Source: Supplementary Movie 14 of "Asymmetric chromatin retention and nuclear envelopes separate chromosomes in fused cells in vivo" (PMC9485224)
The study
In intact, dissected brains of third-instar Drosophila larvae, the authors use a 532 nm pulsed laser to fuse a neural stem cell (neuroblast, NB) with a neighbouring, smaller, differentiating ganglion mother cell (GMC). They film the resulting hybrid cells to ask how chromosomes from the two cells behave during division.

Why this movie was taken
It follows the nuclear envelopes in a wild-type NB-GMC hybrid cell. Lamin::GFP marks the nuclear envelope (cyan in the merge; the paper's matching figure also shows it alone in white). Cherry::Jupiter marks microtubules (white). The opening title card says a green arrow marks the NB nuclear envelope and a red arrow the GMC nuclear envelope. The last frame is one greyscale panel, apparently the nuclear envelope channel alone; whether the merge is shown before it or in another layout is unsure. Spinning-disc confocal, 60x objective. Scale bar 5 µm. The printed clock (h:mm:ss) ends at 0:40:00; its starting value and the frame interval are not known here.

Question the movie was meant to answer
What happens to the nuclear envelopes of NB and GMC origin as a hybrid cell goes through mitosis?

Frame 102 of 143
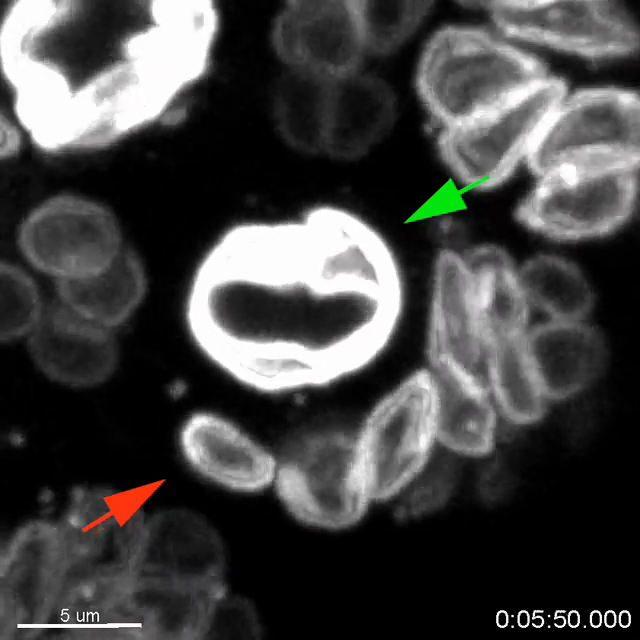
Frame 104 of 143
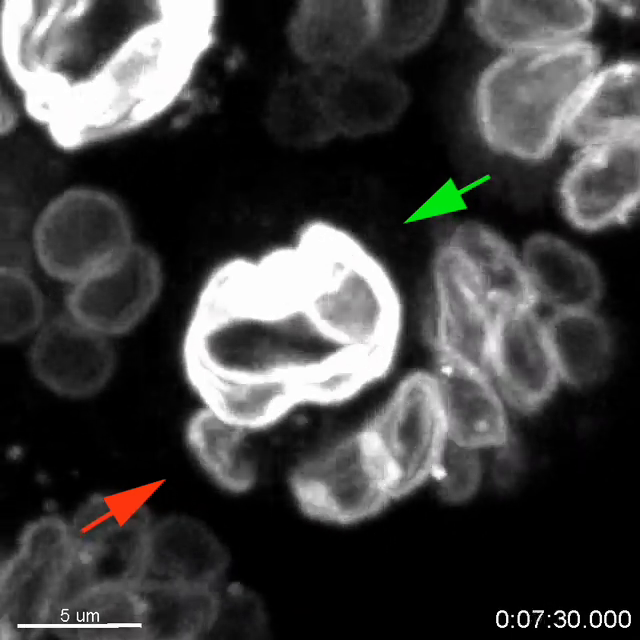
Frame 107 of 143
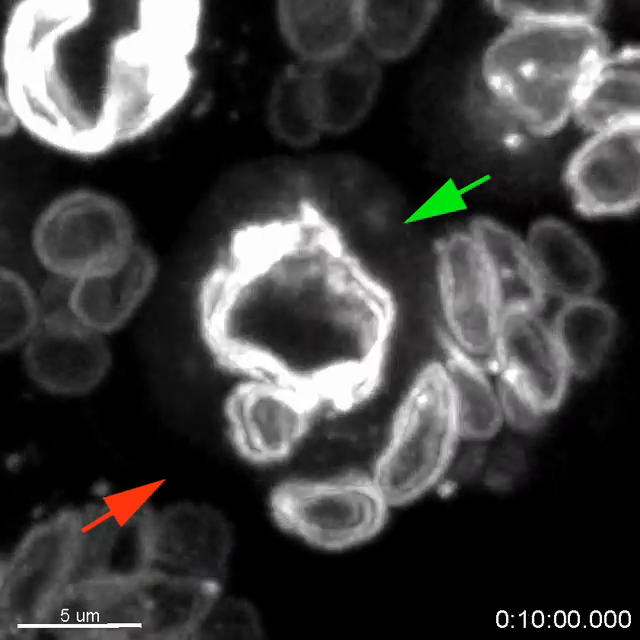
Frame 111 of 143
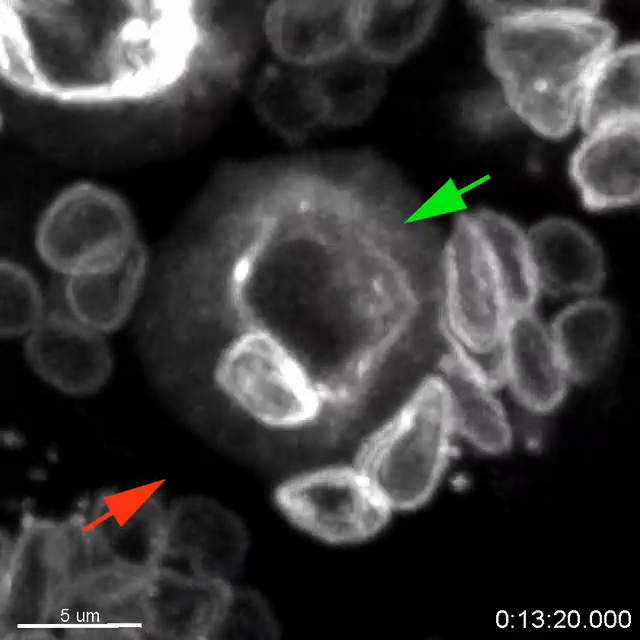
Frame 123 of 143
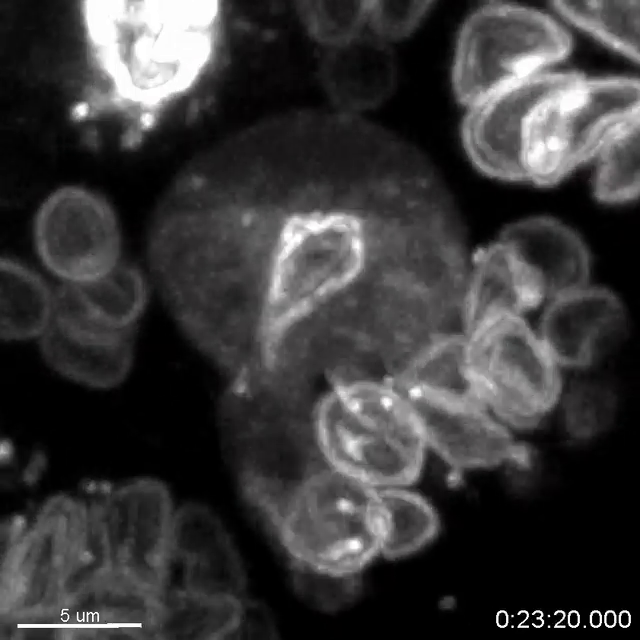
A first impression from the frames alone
Two nuclei in one apparent cytoplasm disassemble their laminas in sequence, neuroblast first and GMC about five minutes later. Seen: the neuroblast shell thins and opens by about 10:00 (frame 107) and is a faint sheath by 13:20 (frame 111), while the GMC rim still looks continuous. The GMC rim is broken at 14:10 (frame 53) and is scattered fragments by 15:50 (frame 114). Established: CDK1-driven phosphorylation loosens the lamina, and diffusible mitotic activity usually pulls fused nuclei together. Inference: readiness is partly local to each nucleus (nuclear cyclin import, replication state, lamina composition), or centrosomes trigger the nearer envelope first. The basal aster sits close to the GMC nucleus by 10:00, so distance from an aster alone does not explain the delay well.

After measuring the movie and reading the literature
Late-joining nucleus loses its lamina minutes later
In the one laser-fused fly brain cell filmed with a lamina marker, the stem-cell nucleus loses its lamin shell about two to four minutes before the nucleus of the smaller fused cell; the cause is untested, but the smaller nucleus had entered the shared cytoplasm only minutes earlier.

Two tests that would settle the cause could not be run: the laser time of this cell is not printed, and only one hybrid carries a lamin marker. The order is therefore seen in 1 of 1 cell; its cause is untested.

When a cell enters mitosis its lamina dissolves under diffusible kinase activity, so two nuclei in one cytoplasm should break down close together. Here they go in order. The neuroblast (NB) shell is closed to about 10:50, in pieces by 12:30 and a faint sheath by 13:20. The GMC shell is still closed at 13:20, patchy at 14:10 and scattered by 15:50. Rim continuity halves at about 12:40 for the NB and 14:10-15:00 for the GMC, while two unfused neighbours change little. The lag is about 2-4 minutes, not clearly five. Against a clean reading, the GMC rim was also weak at 6:40-9:10, NB thinning before 10:00 is hidden by saturation, and the score calls the GMC whole at 14:10 when the eye does not.

The reader proposed local readiness of each nucleus. A simpler point is that the nuclei had not shared a cytoplasm for long. The GMC nucleus lies outside until about 6:40 and meets the NB nucleus at 7:30-8:20; the paper draws it in a separate cell at -07:30 and inside at 00:00. In Movie 1, one G1-S GMC nucleus entering a mitotic NB loses its reporter in 2-3 minutes. Against this, breakdown here takes 6-7 minutes from entry, and most parallel-spindle hybrids, many fused just before NEB, form both spindles together (Fig 2f, h). I put late exposure at 0.5 and local readiness at 0.3; they can act together.

Proxies in other movies are mixed. In Movie 4 NB chromosomes congress at about 19:00-20:30 while GMC chromatin is a compact ball, joining at 24:00-25:30. In Movie 5 the NB spindle fills first. But in Fig 2h about 11-12 of about 15 hybrids show no lag and one is reversed. The order is not a rule.

Lamin is not a barrier marker: normal neuroblasts lose the barrier at prometaphase while a lamina persists (PMC8491657). The GMC centre brightens before it breaks (105 to 169), which may be uptake of NB lamin, focus or overlap.

Figure 6b already pictures and draws this sequence in this cell; the text neither states nor measures it. What is left as new is a lag from one cell. I rate it real, already shown, and of low interest.

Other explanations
1. Nucleus-local readiness (unfinished replication, less cyclin B import, lamina composition): about 0.3. For: 41% of NB-contacting GMCs are in S phase, 37% G1-S; breakdown here is slower after entry than in Movie 1; Fig 2h is variable; replication forks delay envelope breakdown in Xenopus extract (PMC7948514, abstract opening only). Against: the Movie 1 G1-S nucleus breaks in 2-3 min (1 cell); Fig 2h mostly zero. The stage of this GMC is unknown. It can act together with late exposure. 
2. NB lamin resupplies the intact GMC shell, prolonging its continuous look: about 0.1. For: the rim median rises from 143-159 (7:30-8:20) to 203-220 (10:00-13:20) and the centre from 105 to 169 as NB lamin falls. Against: contact with the bright NB rim and refocusing can do the same. 
3. Spindle forces tear the GMC shell when it is pulled alongside: about 0.05. It elongates along the spindle at 13:20-14:10, but the aster is near from about 10:00. 
4. Projection, focus or bleaching: about 0.05. Neighbours stay flat. The weak GMC rim at 6:40-9:10 leaves earlier GMC leakage open, since lamin is not a permeability marker.

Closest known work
PMC9485224 (opened, source): the same cell and sequence in Fig 6b; left over is only the measured lag (2-4 min, 1 cell) and the GMC brightening. PMC8491657 (opened, Roubinet 2021), nearest outside paper: normal neuroblasts lose the nuclear barrier at prometaphase while a lamina, 1.8-fold reduced, persists; same cell type and marker, but no acutely fused nuclei and no comparison of two laminas breaking down. PMC7755385 (abstract only): nuclei act as local pacemakers of mitosis in Xenopus extract. PMC7948514 (opening only): ongoing forks delay envelope breakdown in Xenopus extract. PMC6721583 (opening only): asynchronous nuclei and premature condensation. Classical mitotic-interphase fusion work is established knowledge that I did not open.

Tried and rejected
The first ellipse-based rim measure had wrong GMC centres at frames 97 and 100; discarded for the ray method. Area from ray maxima was too noisy to claim GMC swelling. The stretched Cherry::Jupiter channel showed no readable GMC-NB boundary, so fusion could not be dated directly. Movie 3 was viewed for chromatin lag and gave no clear order. Bleaching and focus drift were made unlikely by two flat neighbours. Searches on fused and multinucleate cells, pronuclei, premature condensation, nuclear pacemakers and neuroblast mitosis returned no paper timing lamina loss in two nuclei of an acutely fused cell; seven searches of openly licensed papers do not prove absence.

